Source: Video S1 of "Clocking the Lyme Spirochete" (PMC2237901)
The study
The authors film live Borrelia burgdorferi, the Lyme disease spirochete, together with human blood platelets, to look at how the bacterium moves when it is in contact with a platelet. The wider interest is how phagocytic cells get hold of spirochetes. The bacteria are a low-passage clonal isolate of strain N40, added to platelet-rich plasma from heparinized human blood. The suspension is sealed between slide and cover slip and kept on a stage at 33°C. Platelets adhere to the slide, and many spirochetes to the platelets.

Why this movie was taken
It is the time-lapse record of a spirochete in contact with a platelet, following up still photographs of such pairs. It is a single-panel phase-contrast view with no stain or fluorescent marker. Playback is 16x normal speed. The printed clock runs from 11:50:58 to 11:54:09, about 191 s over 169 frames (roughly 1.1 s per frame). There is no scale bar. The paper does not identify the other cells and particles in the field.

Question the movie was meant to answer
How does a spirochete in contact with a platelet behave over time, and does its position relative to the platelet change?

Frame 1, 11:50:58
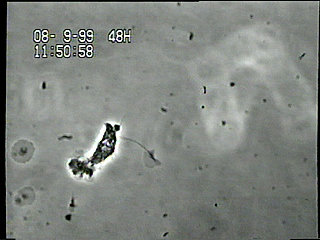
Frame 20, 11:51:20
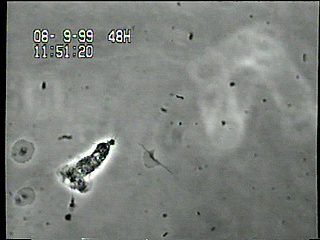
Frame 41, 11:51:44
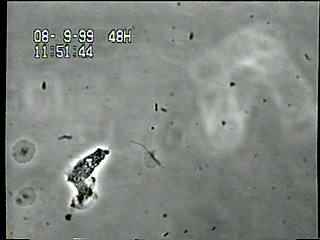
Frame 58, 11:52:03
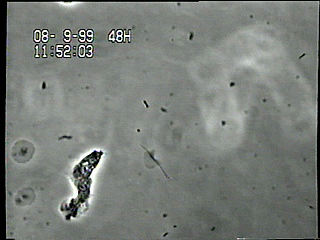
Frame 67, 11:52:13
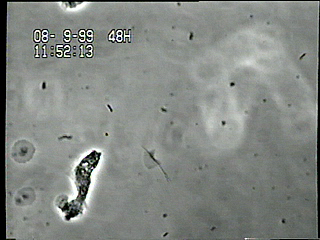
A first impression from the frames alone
Holds are lopsided: long pauses occur only when the far arm is the longer one. Seen: when the arm on the neutrophil's side is the longer one, that state lasts at most about 12 s (11:51:32 to about 11:51:43; about 11:52:52 to 11:53:04; 11:53:44-11:53:46). With the far arm longer, holds last about 11 s, about a minute (to 11:52:49), 10 s and finally about 18 s. Unbiased shuttling with random pauses should divide time more evenly. Inference: the body or the platelet may have preferred docking positions, for example an adhesin-rich segment or pole, unequal motor output at the two ends, or a bias from weak flow. The bias persists after the stage move, although the neutrophil has by then changed position relative to the pair.

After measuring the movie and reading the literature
Tethered Lyme spirochete rests mostly on one side
One Lyme spirochete sliding through its contact with one blood platelet spent about three quarters of three minutes with the same side sticking out further, and often paused near the same off-centre point, but a handful of pauses in one cell cannot show a lasting bias or its cause.

Caveats first. This is one spirochete on one platelet, there is no second movie, and no test of mechanism could be run: no pole is marked, flow was not altered and frames are about 1.1 s apart. The test for a preferred resting place is marginal.

The spirochete slides lengthwise through its platelet contact, one arm growing as the other shrinks. I traced both arms in 168 of 169 frames. Their sum stays near 49 px while each swings widely, as expected if one body is threaded through a fixed contact; blank traces gave nothing.

The first reader's lopsidedness is there. The far (SE) arm is longer in 129 of 168 frames, hardly depending on where zero is set. All three spells over 14 s (65.9, 15.9 and a cut-off 22.7 s) are on the SE side; the longest NW spell is 13.6 s. But five of eight SE spells are shorter than that. P is 0.010 for raw spells, 0.03-0.04 after merging split visits, 0.09 without censored spells and 0.15 also without the longest. The SE share rises from 59% to 88% by thirds, so a changing state rivals a fixed preference.

Where the body stops is the more informative part. Five of seven SE plateaus began at nearly the same off-centre position, before and after the stage move. Against uniform stops this gives P=0.10 at the main trace threshold and about 0.04 at two others. The position creeps during the minute-long hold and is later abandoned for a true end. Only four of nine NW visits run to the platelet-edge floor; the five brief ones stop short, so stopping short is not special to one side. A preferred docking place in this cell is plausible, not established.

The three longest free-particle tracks drift against the preferred side, before and after the move; five of fourteen listed tracks have the opposite sign, several at or near the neutrophil. Flow is therefore an unlikely, not excluded, cause. Forked images, and crossings of 0.55 s in the paper's other cell, mean brief excursions may be missed.

The paper reports the shuttling, mid-course reversals and stops at either end, pools waiting times from faster recordings, and plots nothing by side or position. It suggests receptor complexes are dragged to the ends; a hold short of an end would need them to jam earlier (inference). Borrelia contacts away from the tips, and ends that differ in embedding, are known in mouse vessels.

I judge the observation real, the docking inference partly supported, and its cause and generality unknown.

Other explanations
1. Few heavy-tailed pauses by chance (about 0.35 for the dwell asymmetry). For: P 0.09-0.15 without censored/longest spells; 14% under the heavy-tailed null. Against: pause lengths alone do not predict recurring positions, though that recurrence is itself marginal.
2. State changing with time, e.g. platelet strengthening or fewer reversals (about 0.2, may coexist). SE share by thirds 0.59, 0.82, 0.88.
3. Unequal output or run bias of the two flagellar bundles (about 0.1). Could give uneven dwell; untestable without pole identity.
4. Weak flow toward SE (about 0.07). Against: the 3 longest free-particle tracks (frames 1-92, 7-71, 125-167) have SE components -0.60, -0.73, -0.44 px/frame, i.e. opposite to the preferred side. Not unanimous: of 14 listed tracks 5 had a positive SE component (0.13 to 1.33), several of them at or near the neutrophil. Rods may swim, and depth may differ. Flow was not stopped or reversed.
5. Undersampling: frames about 1.1 s apart against 0.55 s crossings and 1.71 s mean waits in the paper's other cell. Forked double images at 47, 118, 145 show movement within the capture interval. It cannot easily make the constant position of frames 49-98 but leaves 'uninterrupted' unproven.
6. Tracing artefact from dust or choice of zero: unlikely, though absolute stub lengths include a 12 px platelet floor.

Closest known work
Nearest: PMC2237901 (opened in full): same movie and shuttling. Left as new: side-resolved dwell and stop position in this one cell.
PMC2408724 (opened at keyword passages): B. burgdorferi in mouse vessels; transient contacts at tip or elsewhere on the body, and 71% of stationary adhesions have one end more deeply embedded. Same: contacts need not be polar, ends can differ. Differs: endothelium under flow, no repeated shuttling over one contact.
PMC2542414 (opened at passages): tethering and dragging versus stationary adhesion; passages seen give no dwell along the body.
PMC7419657 and PMC8837006, opened at passages: Leptospira crawling by adhesive surface components, with directive and frequently reversing cells; differs in organism and in whole-cell crawling.
PMC7434897 (opened at passages): Leptospira reverses more with one end in gel; no per-side hold times in passages seen.
PMC5318424 (opened at passages): review; back-and-forth transmigration only.
PMC4686178 (opened): none of the searched words matched.

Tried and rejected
The first two tracers overran into noise, dust and the neutrophil halo, and background subtraction left a ghost in the early segment; those lengths were discarded. The final trace uses raw frames before the move, subtracted frames after, and a neutrophil mask. Flow toward SE as driver: not supported by the longest tracks, not excluded. A clean contrast 'NW visits always run to the end-stop, SE holds do not' was checked and dropped: only 4 of 9 NW visits reach the floor. Stretching as the cause of the summed length rising from about 49 to 61 px in 152-169 was not claimed; the NW end passing under the platelet while the tracer keeps its 12 px floor is simpler (inference).

